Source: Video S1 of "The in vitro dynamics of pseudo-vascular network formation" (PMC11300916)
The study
The authors use time-lapse microscopy and image analysis to follow how seven human and mouse cancer cell lines arrange themselves over time on a basement membrane extract gel. This is a culture assay for vasculogenic mimicry, in which cancer cells rather than endothelial cells make vessel-like structures.

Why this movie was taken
It is the example for U87MG, a human high-grade brain cancer line, in a set of one movie per line. In the assay, 60,000 cells in 300 µl of endothelial basal medium (EBM-2) are seeded on the gel in a well of a 24-well plate. No drug is named for this movie. Imaging is phase contrast (Incucyte S3, 4x), with no fluorescent marker. It is a single panel, presumably one of the four fields taken per well. Images were taken every 1 h; the printed clock runs from 0 to 2 days (48 h). The field is 4.34 x 3.25 mm; scale bar 1 mm. The gel surface curves near the well wall (meniscus), which can cause imaging artefacts.

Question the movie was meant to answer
How does the arrangement of U87MG cells on the gel change over time, if at all, and when?

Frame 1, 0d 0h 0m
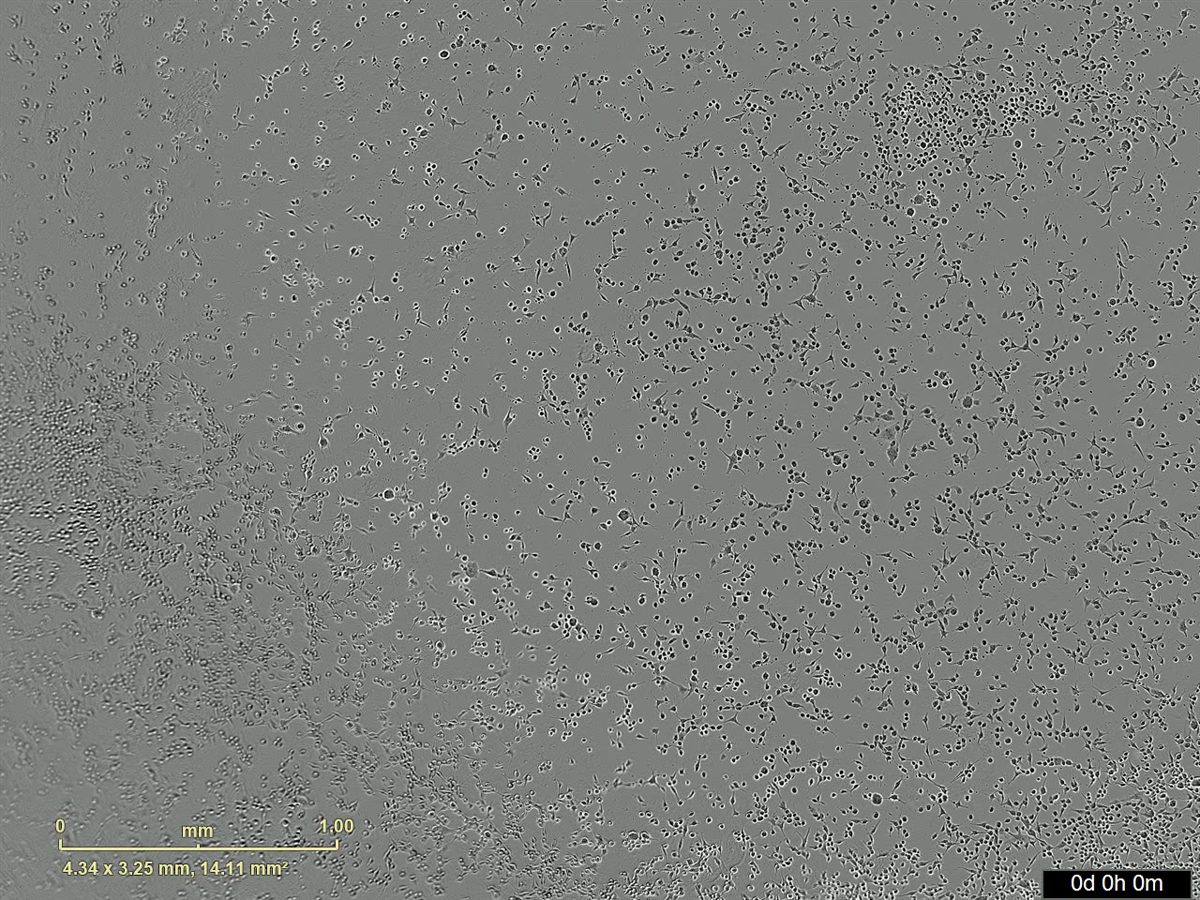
U87MG glioma cells have been seeded on a basement membrane gel, a soft, laminin- and collagen IV-rich matrix, and are just beginning to grip it. In other work, cells on such gels bind the matrix through integrins, extend protrusions and pull with actomyosin; the strained matrix and direct contacts then guide neighbours into cords around cell-free spaces. The assay asks whether tumour cells do this without endothelial cells, and whether any network lasts or collapses into clumps. Cords alone would not prove a hollow, perfused vessel.

At clock zero the population is mostly single cells with no connected network. Many cells are still round and phase-bright at the rim, but a good share are already spindle-shaped or star-shaped with thin processes, so adhesion has begun and the clock probably starts some time after seeding. Some cells touch in short chains or small groups, which could be early contacts or simply chance settling. A few much larger bodies are probably giant cells or tight clumps. Seeding is uneven, with crowded patches beside sparse areas, and this may decide where cells can reach one another first. Toward the side where the cells lose contrast, probably at the meniscus, their shapes cannot be judged reliably.

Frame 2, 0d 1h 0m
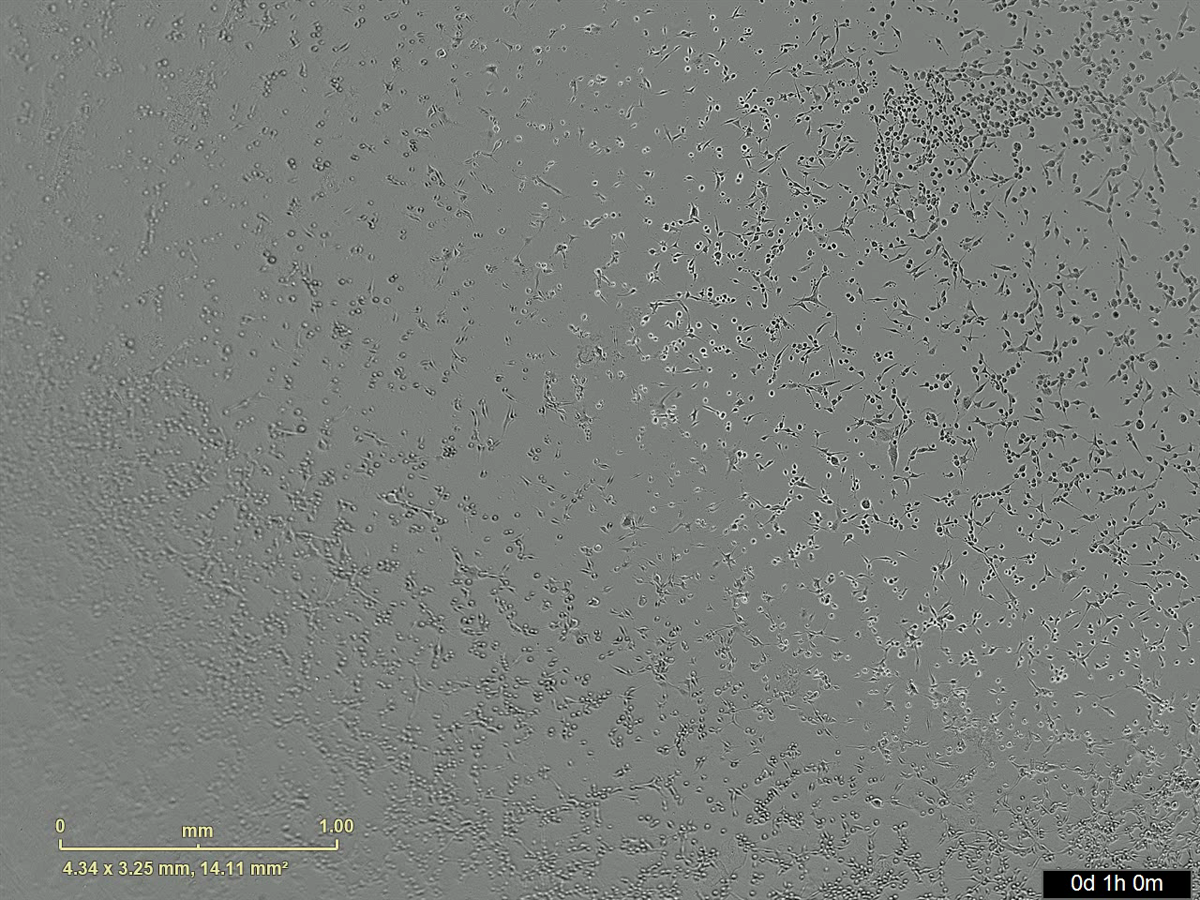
Within an hour the glioma cells have gone from gripping the gel to spreading and linking up. Where contrast is still good, more of them are spindle- or star-shaped with longer processes, and several loose rows of touching round cells have become short strands of elongated cells joined end to end. This pace fits actin-driven protrusion and integrin adhesion in cells that have already attached, and is too fast for cell division to explain. Some strands probably form as neighbours pull on the soft matrix and on each other, though hourly images cannot separate that from cells crawling into contact.

The strands span only a few cells, and many round single cells remain between them, so there is still no network. The crowded patch holds its place, so local rearrangement outweighs long-range migration so far. The paler, relief-like look now covering over half the field is probably optical, so it should not be read as cell flattening or loss.

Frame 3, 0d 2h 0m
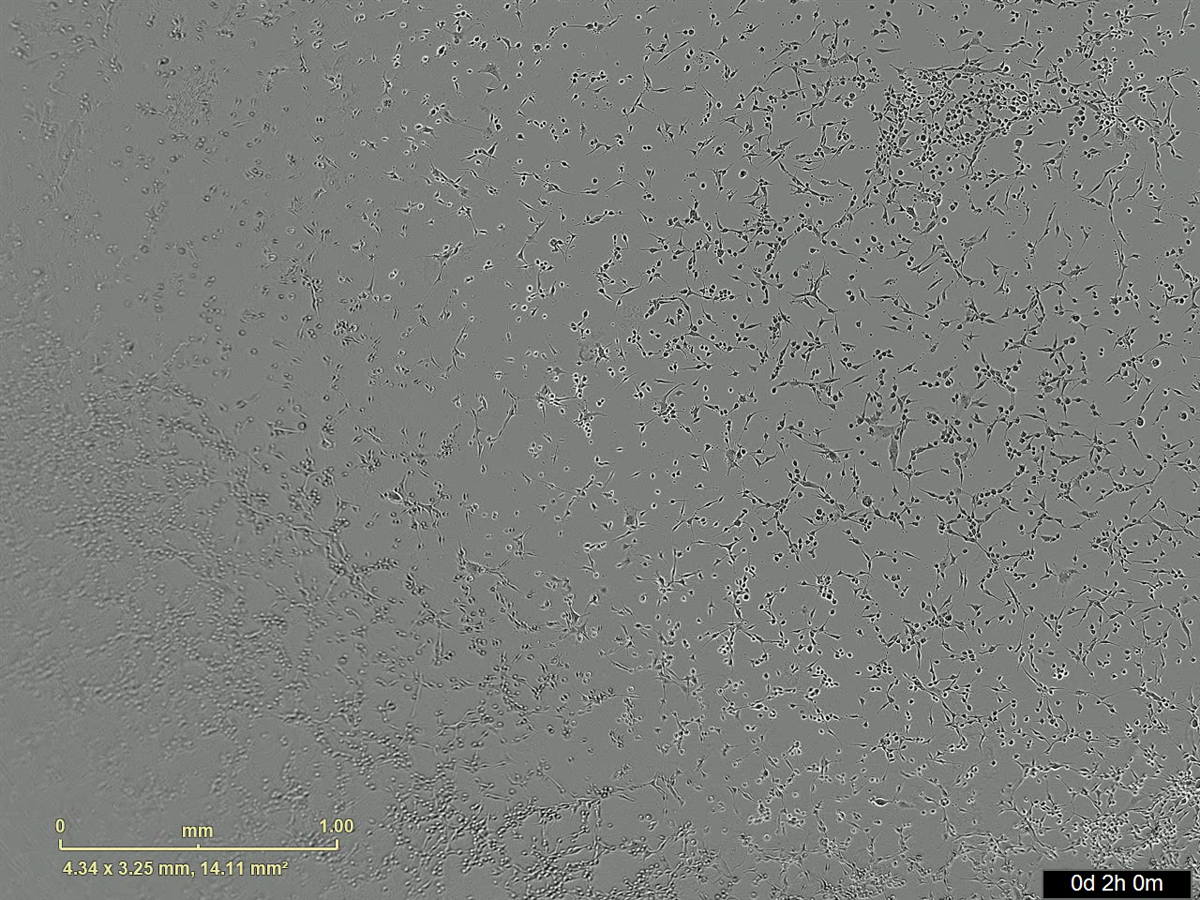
The glioma cells are now extending strands and joining them at branch points, the first step from isolated chains toward a mesh. Where both hours can be compared, more cells are spindle- or star-shaped with long, thin processes. Chains that spanned only a few cells now meet neighbouring chains, partly outlining small cell-free spaces. Some junctions are compact groups with elongated cells radiating from them, as expected if cells pull on one another and on the gel, though gel strain is not visible here.

The large, probably giant cells and several strands have stayed almost in place while smaller neighbours reached toward or joined them. Growth is therefore still mainly local, through protrusion and short movements. Many round or unconnected cells remain, so the links are patchy and the network incomplete. Sharp contrast has returned to much of the area that looked relief-like an hour ago, supporting the earlier reading that this was optical.

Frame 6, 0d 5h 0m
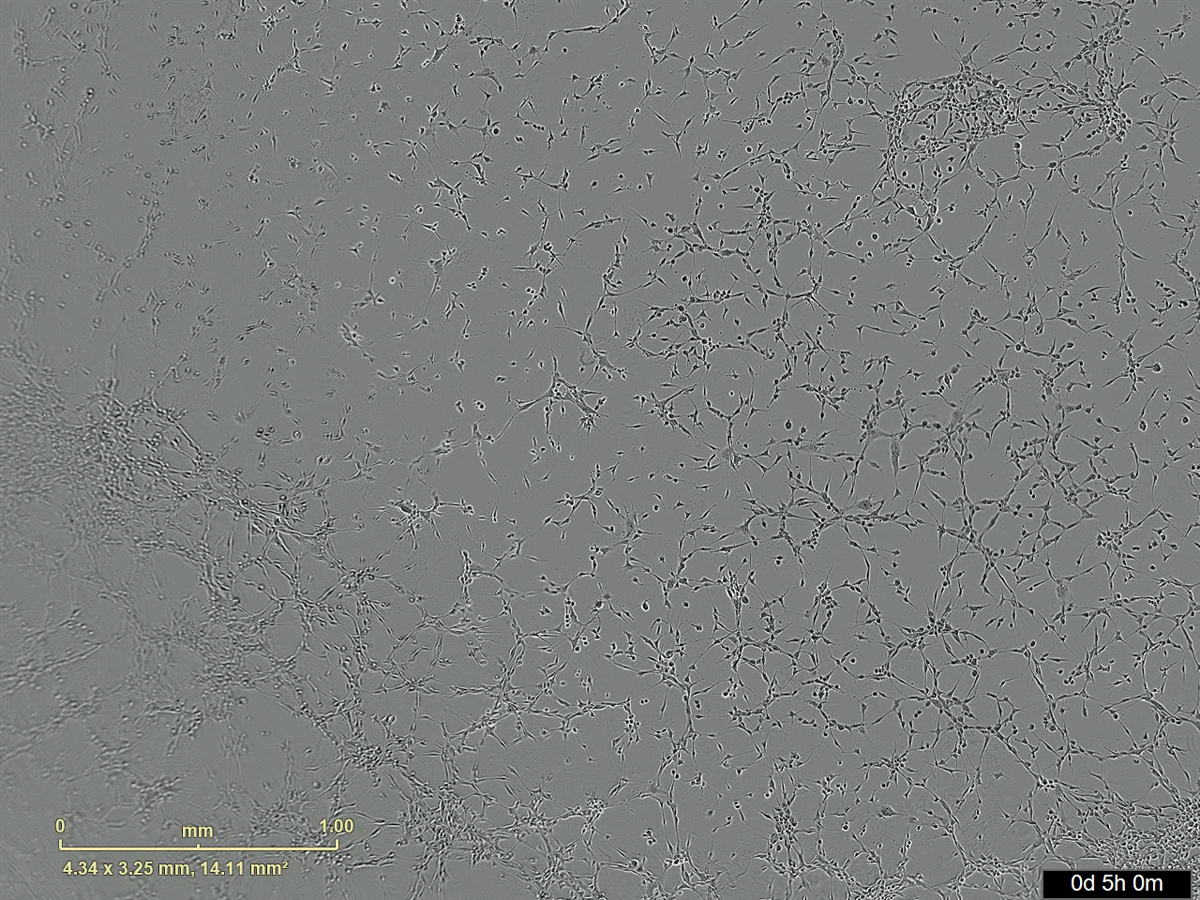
The glioma cells are now joining their local chains into a patchy mesh. Between 2 and 5 h, most round cells in the well-resolved region become spindle- or star-shaped, and strands link around cell-free spaces roughly 0.1 to 0.2 mm across. The change builds steadily from hour to hour, too fast for division to account for it, so existing cells are being rearranged.

Cells converge on compact hubs, including some of the probable giant cells, which stay nearly in place while neighbours align into strands radiating from them. This fits actomyosin pulling along aligned cells and strained matrix, although directed crawling could contribute. In the crowded area near the presumed meniscus, a loose carpet of cells has gathered into thicker cords with clearings between them; better contrast exaggerates this but cannot explain the new layout.

Local density seems to set the pace: cells in the sparse region have elongated too, but mostly remain single or in small stars, probably because neighbours are out of reach.

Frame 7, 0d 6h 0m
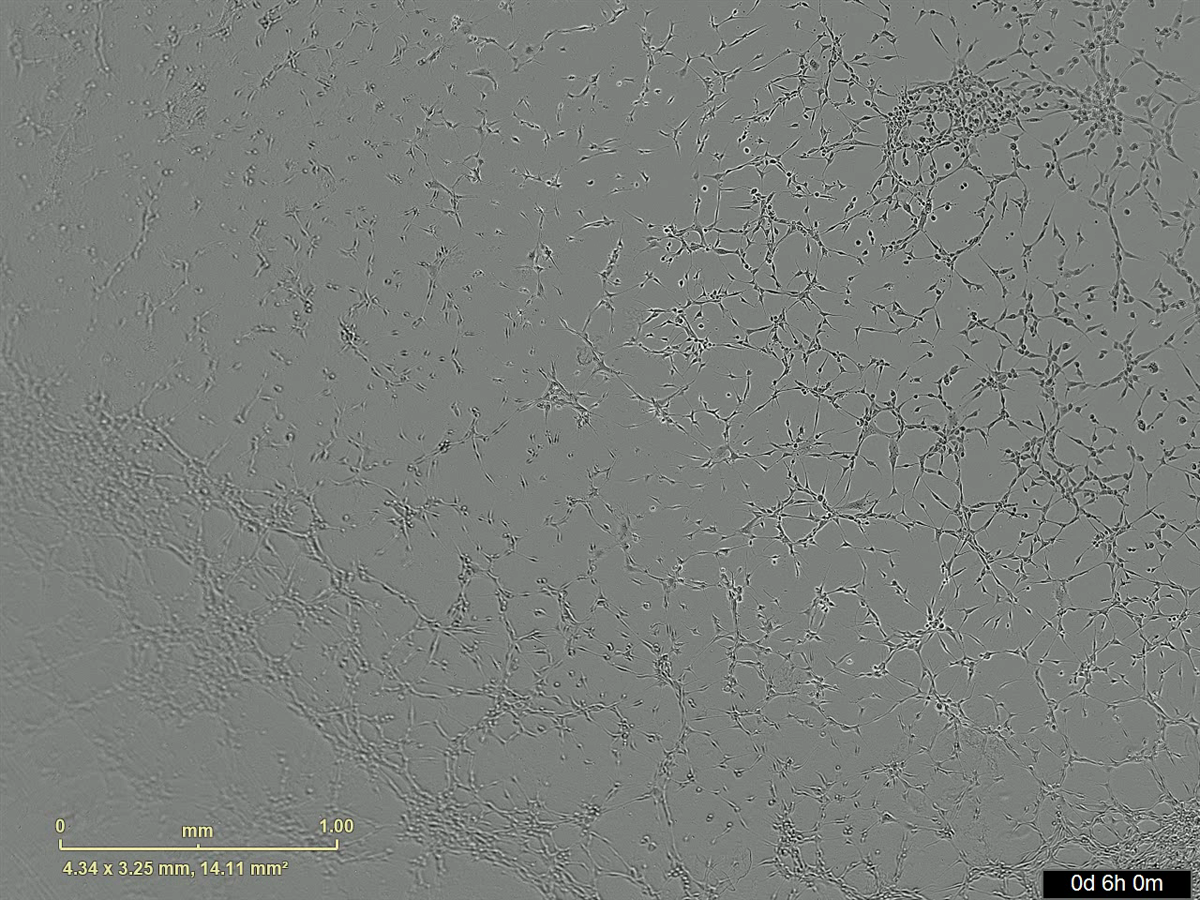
The glioma cells are now consolidating the patchy mesh: they tighten existing strands more than they lay out new ones. Where contrast is still good, cells have drawn into line along cords, leaving emptier clearings between them. Beside one hub, loosely grouped cells have opened into an almost complete ring around a small cell-free space. The main hubs and large, probably giant cells have barely moved, so they probably serve as anchors while actomyosin pulling and short-range crawling bring neighbours into line. Hourly images cannot separate the two.

In the crowded area near the presumed meniscus, the diffuse band of cells now reads as long, thick cords meeting at nodes. Relief-like contrast has returned there and across much of the field, so cord thickness and apparent cell loss are uncertain, but the continuous cord layout appears real. Sparse-region cells remain mostly single or in small groups, again suggesting that reach between neighbours limits assembly. The network is still incomplete, and shows no sign of collapse.

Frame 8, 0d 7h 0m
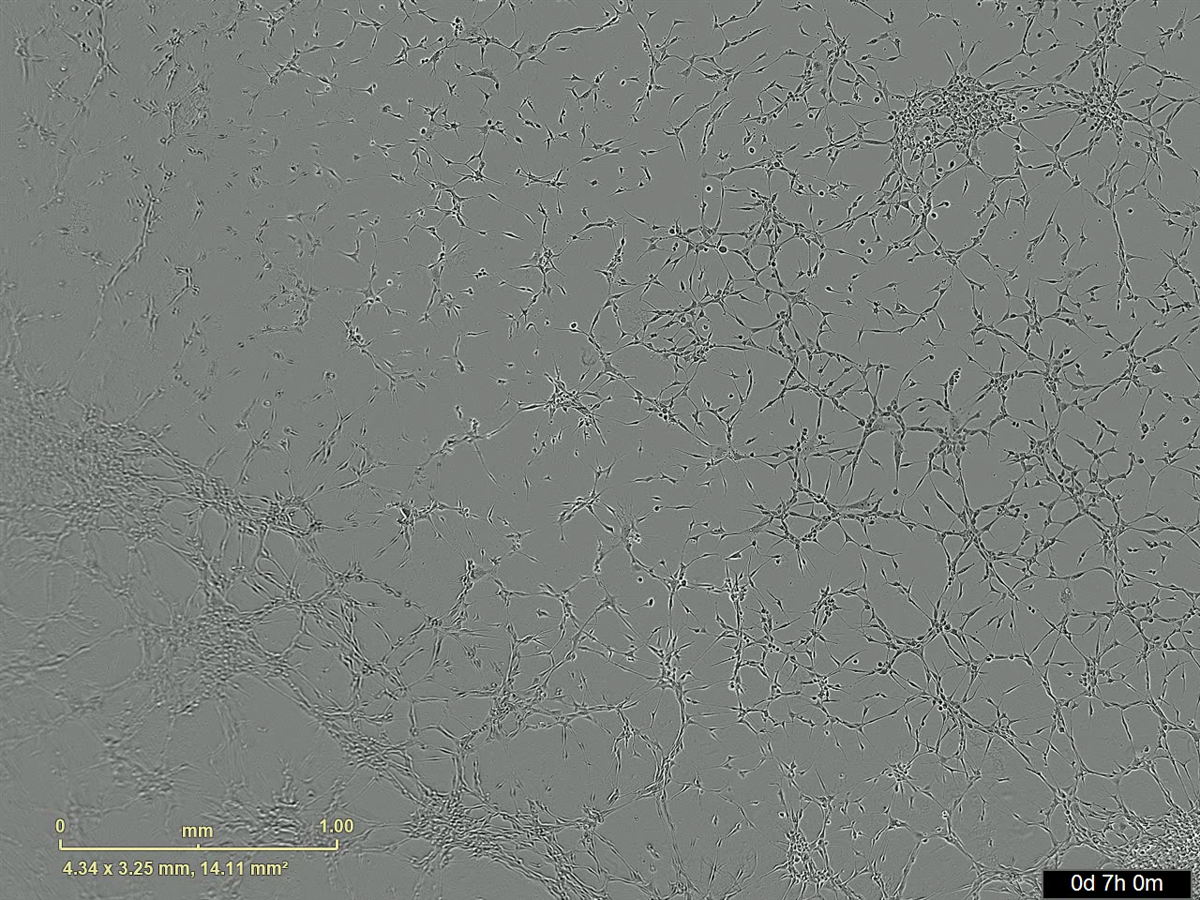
The glioma cells are now tightening the mesh and bridging its gaps at once. Between hubs, loosely scattered cells have lined up into longer strands, and one cord running from a compact hub has become a bundle of several parallel cells. A small ring of cells beside a probable giant cell has narrowed slightly while that cell stayed put, as expected if actomyosin tension draws neighbours toward fixed anchors; crawling along existing strands could give the same result.

The densest patch has drawn in its cells and largely filled its small internal clearing, so crowding may favour clumping over open loops. This is only a first hint of compaction, since the cords around it persist.

In the sparse region, some small stars have connected through thin chains, so limited reach seems to slow assembly there rather than prevent it. Near the presumed meniscus, cords and nodes persist, supporting their reality, but sharper contrast limits judgement of any thickening.

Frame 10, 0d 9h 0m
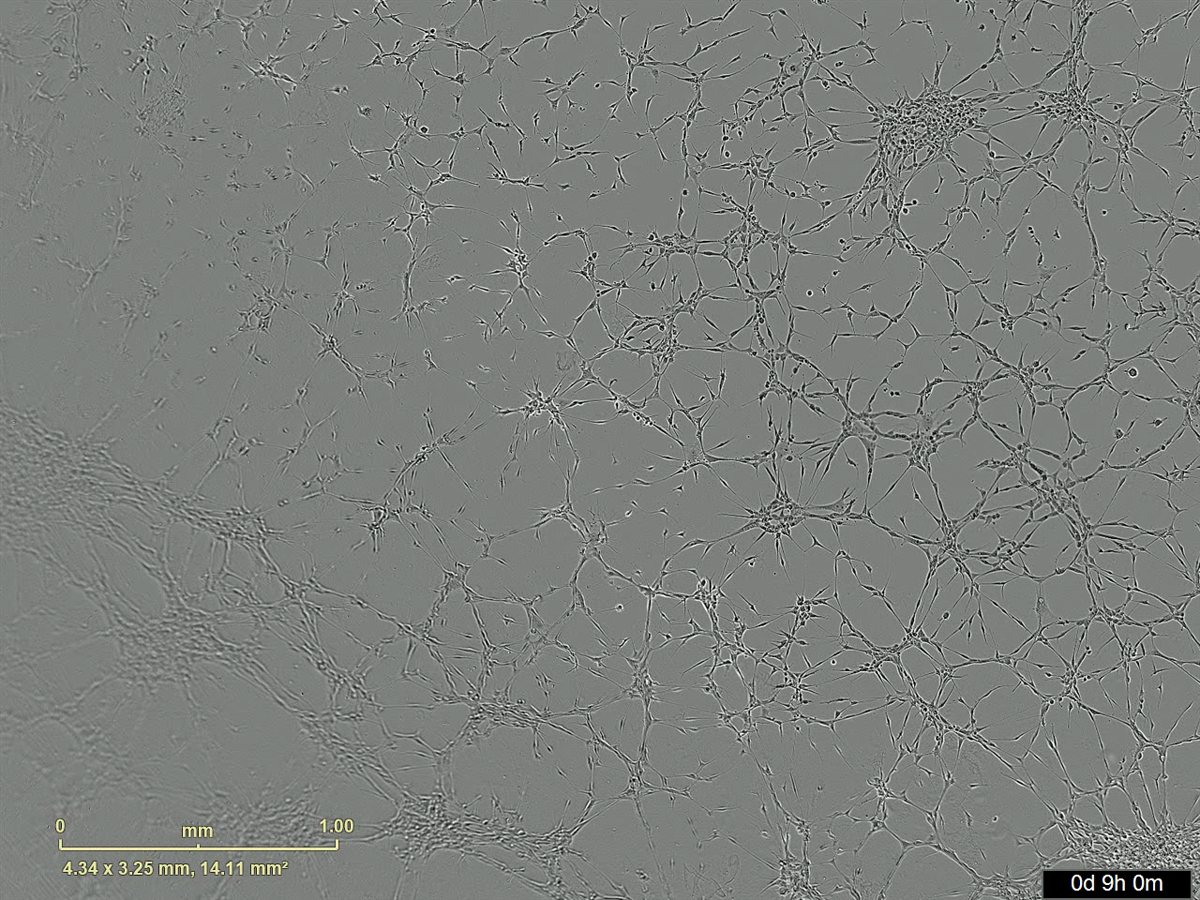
The glioma network is now coarsening as well as connecting: some cells bridge wide gaps while others give up small loops and pack into nodes. Below one star-shaped hub, scattered cells line up into a chain by 8 h, and by 9 h they form a thin, nearly straight cord to the next group. That order suggests recruitment and alignment first, then tightening, probably by actomyosin tension along the linked cells.

Elsewhere, a small ring at a branching hub is still open at 8 h but has closed into a compact node by 9 h, its radiating strands still attached. The densest patch has also drawn in its margin, strengthening the earlier hint of compaction. Fewer loose cells remain between cords, so clearings look emptier and larger. Contraction is therefore concentrating cells at nodes without breaking the mesh.

Hubs across the field shift together, probably stage or gel drift rather than migration. Sparse-region cells still lag, mostly in short chains.

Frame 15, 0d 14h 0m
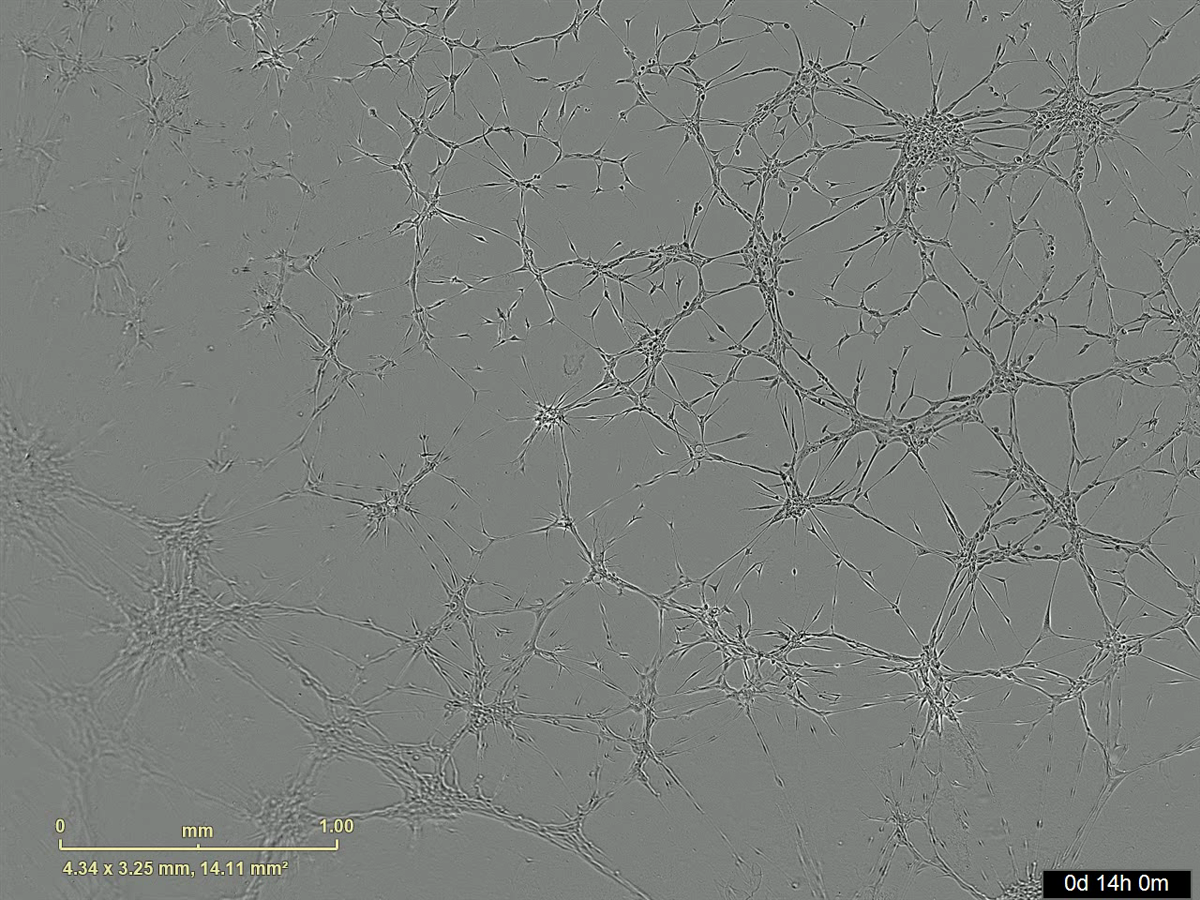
The glioma network is now coarsening strongly: small loops close, their cells pack into nodes and multi-cell cords, and the remaining clearings merge and widen. Two neighbouring hubs become one thick cord by about 12 h, while a loop beneath another node narrows progressively into a compact, elongated aggregate. The densest patch within the mesh has tightened into a star with cables to the next hub. Near the presumed meniscus, the broad cellular band has separated into compact hubs that sit closer together. Hubs are therefore not simply fixed anchors, as I suggested earlier; some are drawn together, probably by actomyosin tension through cells and gel.

This tension also costs connections. At the lower edge, where contrast is good, a sheet of closely packed cells gathers from about 10 h and is almost wholly out of view by 14 h. The strands joining it to the mesh straighten, then several thin to rows of spaced spindle cells, and the area below the compacted loop empties. The contracting sheet probably outpulls these few-cell strands. The sparse region, by contrast, is still assembling: isolated stars have linked into a chain that reaches the main mesh. Local density thus appears to set the stage: the sparse areas connect while the crowded ones already condense.

